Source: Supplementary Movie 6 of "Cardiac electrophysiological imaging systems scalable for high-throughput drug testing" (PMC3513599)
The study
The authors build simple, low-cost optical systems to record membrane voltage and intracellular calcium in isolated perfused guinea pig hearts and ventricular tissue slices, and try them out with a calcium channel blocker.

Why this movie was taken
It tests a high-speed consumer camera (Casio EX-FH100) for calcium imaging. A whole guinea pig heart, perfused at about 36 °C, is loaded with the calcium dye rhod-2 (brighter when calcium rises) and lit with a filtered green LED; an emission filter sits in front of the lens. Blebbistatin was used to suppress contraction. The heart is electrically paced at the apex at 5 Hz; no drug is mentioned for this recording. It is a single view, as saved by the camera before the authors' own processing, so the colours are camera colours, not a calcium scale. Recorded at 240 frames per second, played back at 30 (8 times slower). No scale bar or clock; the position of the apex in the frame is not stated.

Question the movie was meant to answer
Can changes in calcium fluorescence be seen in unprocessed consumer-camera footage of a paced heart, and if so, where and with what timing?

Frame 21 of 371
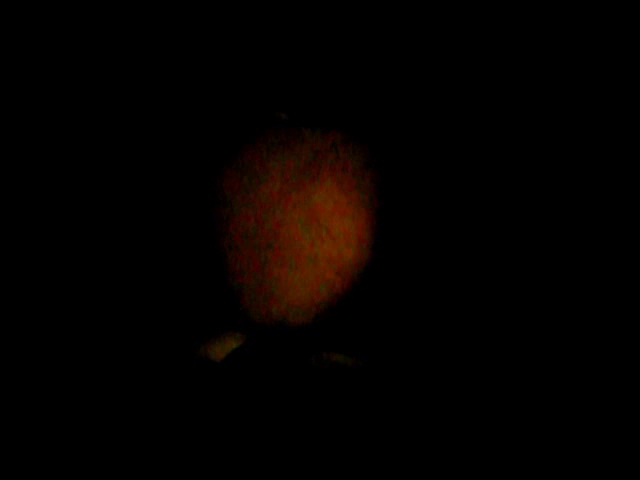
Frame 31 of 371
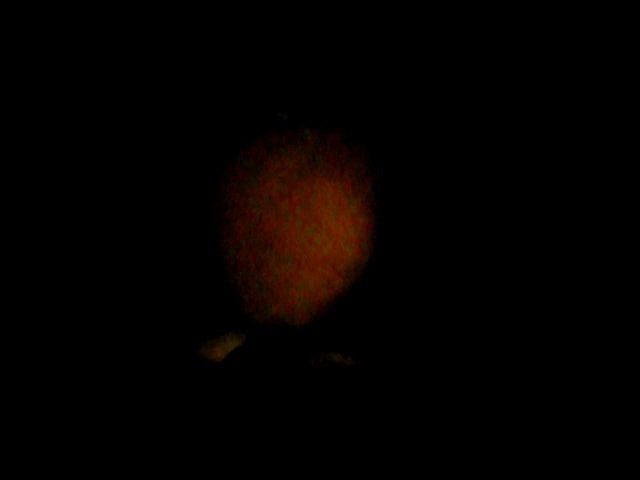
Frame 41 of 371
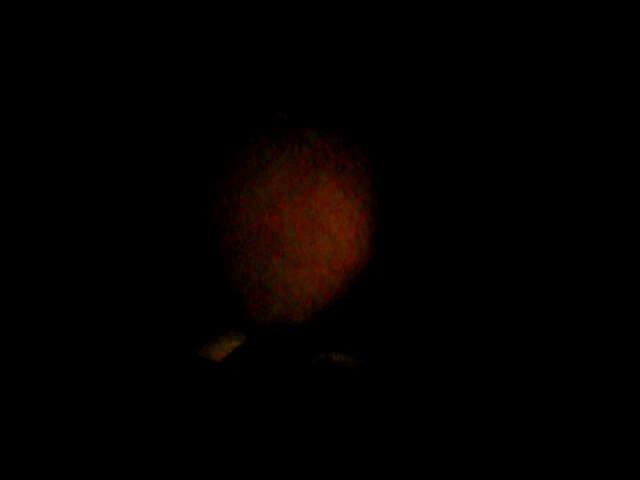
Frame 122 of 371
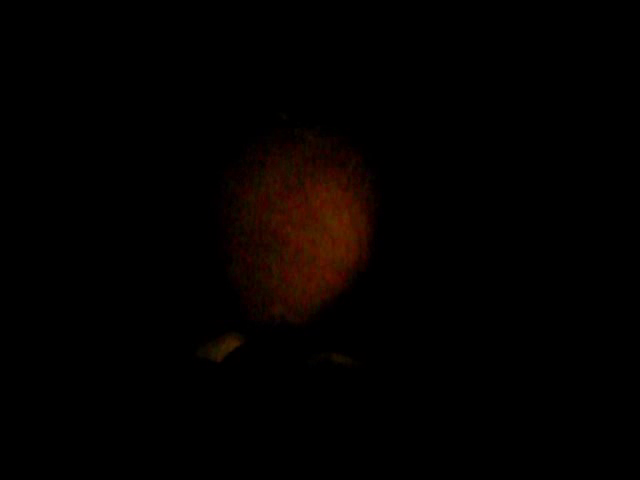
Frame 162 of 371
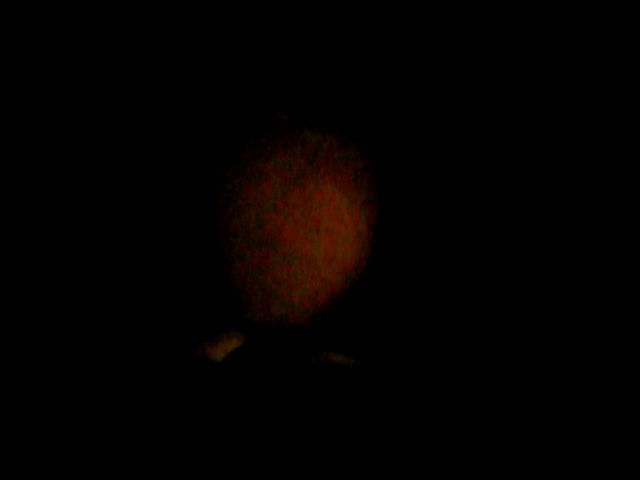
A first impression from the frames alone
A second, slower calcium rhythm in the probable atrium runs independently of the paced ventricles. Seen: the shoulder fires near frames 12, 76, 140, 204, 269 and 332, about every 64 frames, while the ventricles fire every 40. It fires before, during and after the ventricular transient in turn. Its transient is also shorter, about 11 frames at half height against about 20. The background mentions only apical pacing. Known: fast ventricular pacing can coexist with an independent sinus rhythm if ventricle-to-atrium conduction fails. Inference: retrograde conduction is blocked and a supraventricular pacemaker, probably the sinus node, drives the atrium.

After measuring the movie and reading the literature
Probable atrium keeps its own beat during pacing
In one isolated guinea pig heart whose main pumping chambers were driven 5 times a second, a patch at the upper right edge, very probably atrium, kept its own steady rhythm of about 3 beats a second, and none of the 9 recorded driven beats set it off or reset it.

What cannot be tested comes first: there is no electrogram, no view of the right atrium and only one paced heart. The two rhythms are seen; the mechanism is inferred.

The upper right edge of this heart beats to its own clock. The ventricles light up every 40.0 frames, nine times; a sharply bounded patch at the upper right lights up every 64.08 +/- 0.05 frames, six times, at the frames the first reader gave. Its beats fall anywhere in the ventricular cycle and stray by at most 0.26 frame from a perfect metronome. The rhythm is absent from two stationary objects and essentially from the rest of the heart. All 27 patch blocks brighten and none of 75 neighbours darkens appreciably, which argues against motion.

The patch is very probably atrium. In a different heart, in sinus rhythm, the same corner fires once per ventricular beat, always 11 frames earlier, with a sharp step at its border. In a further sinus-rhythm movie the upper chamber again lights first. The patch's transient is shorter than the ventricle's, as reported for guinea pig atrium.

None of nine paced ventricular beats evoked an extra beat in the patch. Five came at least 107 ms after its previous beat, when atrium should be excitable (refractory about 64-75 ms). The simplest reading is failed retrograde capture with a supraventricular pacemaker in charge. Whether that is true block or collision inside the AV node is unresolved, and forward conduction cannot be judged.

The clock needs correcting. Movie 5 shows the same ventricles beating every 48 camera frames, which is 5 Hz at 240 fps, so the raw file, at 40 frames per beat, runs at about 200 fps. The patch then beats at about 187/min. That is slower than a published 242/min and faster than this paper's other sinus-rhythm hearts. The sinus node is therefore likely but not identified. Five patch beats nearly equal eight ventricular beats, so exact 8:5 locking cannot be excluded numerically.

The paper shows but does not discuss this: in Fig. 4c the paced heart's corner stays dark while the ventricles brighten, and Movie 5 shows it out of step. It is also ordinary physiology: others cut the atria off "to reduce competitive stimulation". The observation is real and clean, of a known kind, in one heart for under two seconds. Its use is a warning that averages over the whole heart mix two rhythms.

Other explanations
1. Ventricular muscle with 2:1-type or exit block: <3 %. Against: 64 is not a multiple of 40; leads by an A-V-like delay in the sinus heart.
2. Locking at 8 ventricular to 5 shoulder beats: about 3 %. For: 5 shoulder intervals = 320.4 +/- 0.3 frames and 8 ventricular = 320, so the record cannot distinguish it numerically. Against: retrograde Wenckebach should give uneven intervals; all 5 are even to half a frame.
3. Ectopic atrial or junctional focus: about 15 %. Not excluded; spread inside the patch is about 0.75 frame, below resolution.
4. Motion of the patch: <5 % as main cause. For: the shoulder edge measure moves about 1.7 px over its own cycle, but it is confounded by brightness. Against: 27 of 27 patch blocks brighten; 0 of 75 surrounding blocks darken by more than 0.3 grey level, whereas motion should darken one side. Moving atrium would still report an independent beat.
5. Lamp, compression or aliasing: <1 %. Absent from two stationary objects. The raw file's altered frame rate changes milliseconds, not the two rhythms.

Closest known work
Nearest opened: PMC5256165, isolated guinea pig hearts paced on the ventricle at 300 ms, where "the atria were excised to reduce competitive stimulation". Same: independent atrial beating during ventricular pacing treated as an expected nuisance. Differs: atria removed, no dissociation recorded. What is left as new here: only the measured example (6 against 9 beats, one heart) from consumer-camera calcium footage.
PMC10650485 (opened): guinea pig right atrial calcium transients shorter than ventricular; isolated strips.
PMC13327299 (opened passages): basal 242/min in working guinea pig heart; faster than here.
PMC6593233 (opened passages): guinea pig atrial refractory period about 64-75 ms.
PMC8971487 (opened passages): apex-paced guinea pig hearts, calcium dye; no atrial rhythm in passages read.
PMC10154624 (opened passages): rabbit AV-node block, forward direction.
PMC7252768 (abstract only): retrograde conduction tested by ventricular pacing in patients.

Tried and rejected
Stationary-object control and ventricular leak subtraction: rhythm survives. Edge tracking for motion: confounded; replaced by a sign test, which argues against motion. Search for atrial capture by ventricular beats: 0 of 9. Search for fusion or ventricular capture: none, not decisive. Atrial entry direction: below resolution. Dropped-frame search: nothing above noise. Movie 3 shoulder trace: box missed the patch, unused. Two scripts failed on syntax. All ten literature searches used; mostly clinical hits, so older non-open electrophysiology is not covered.

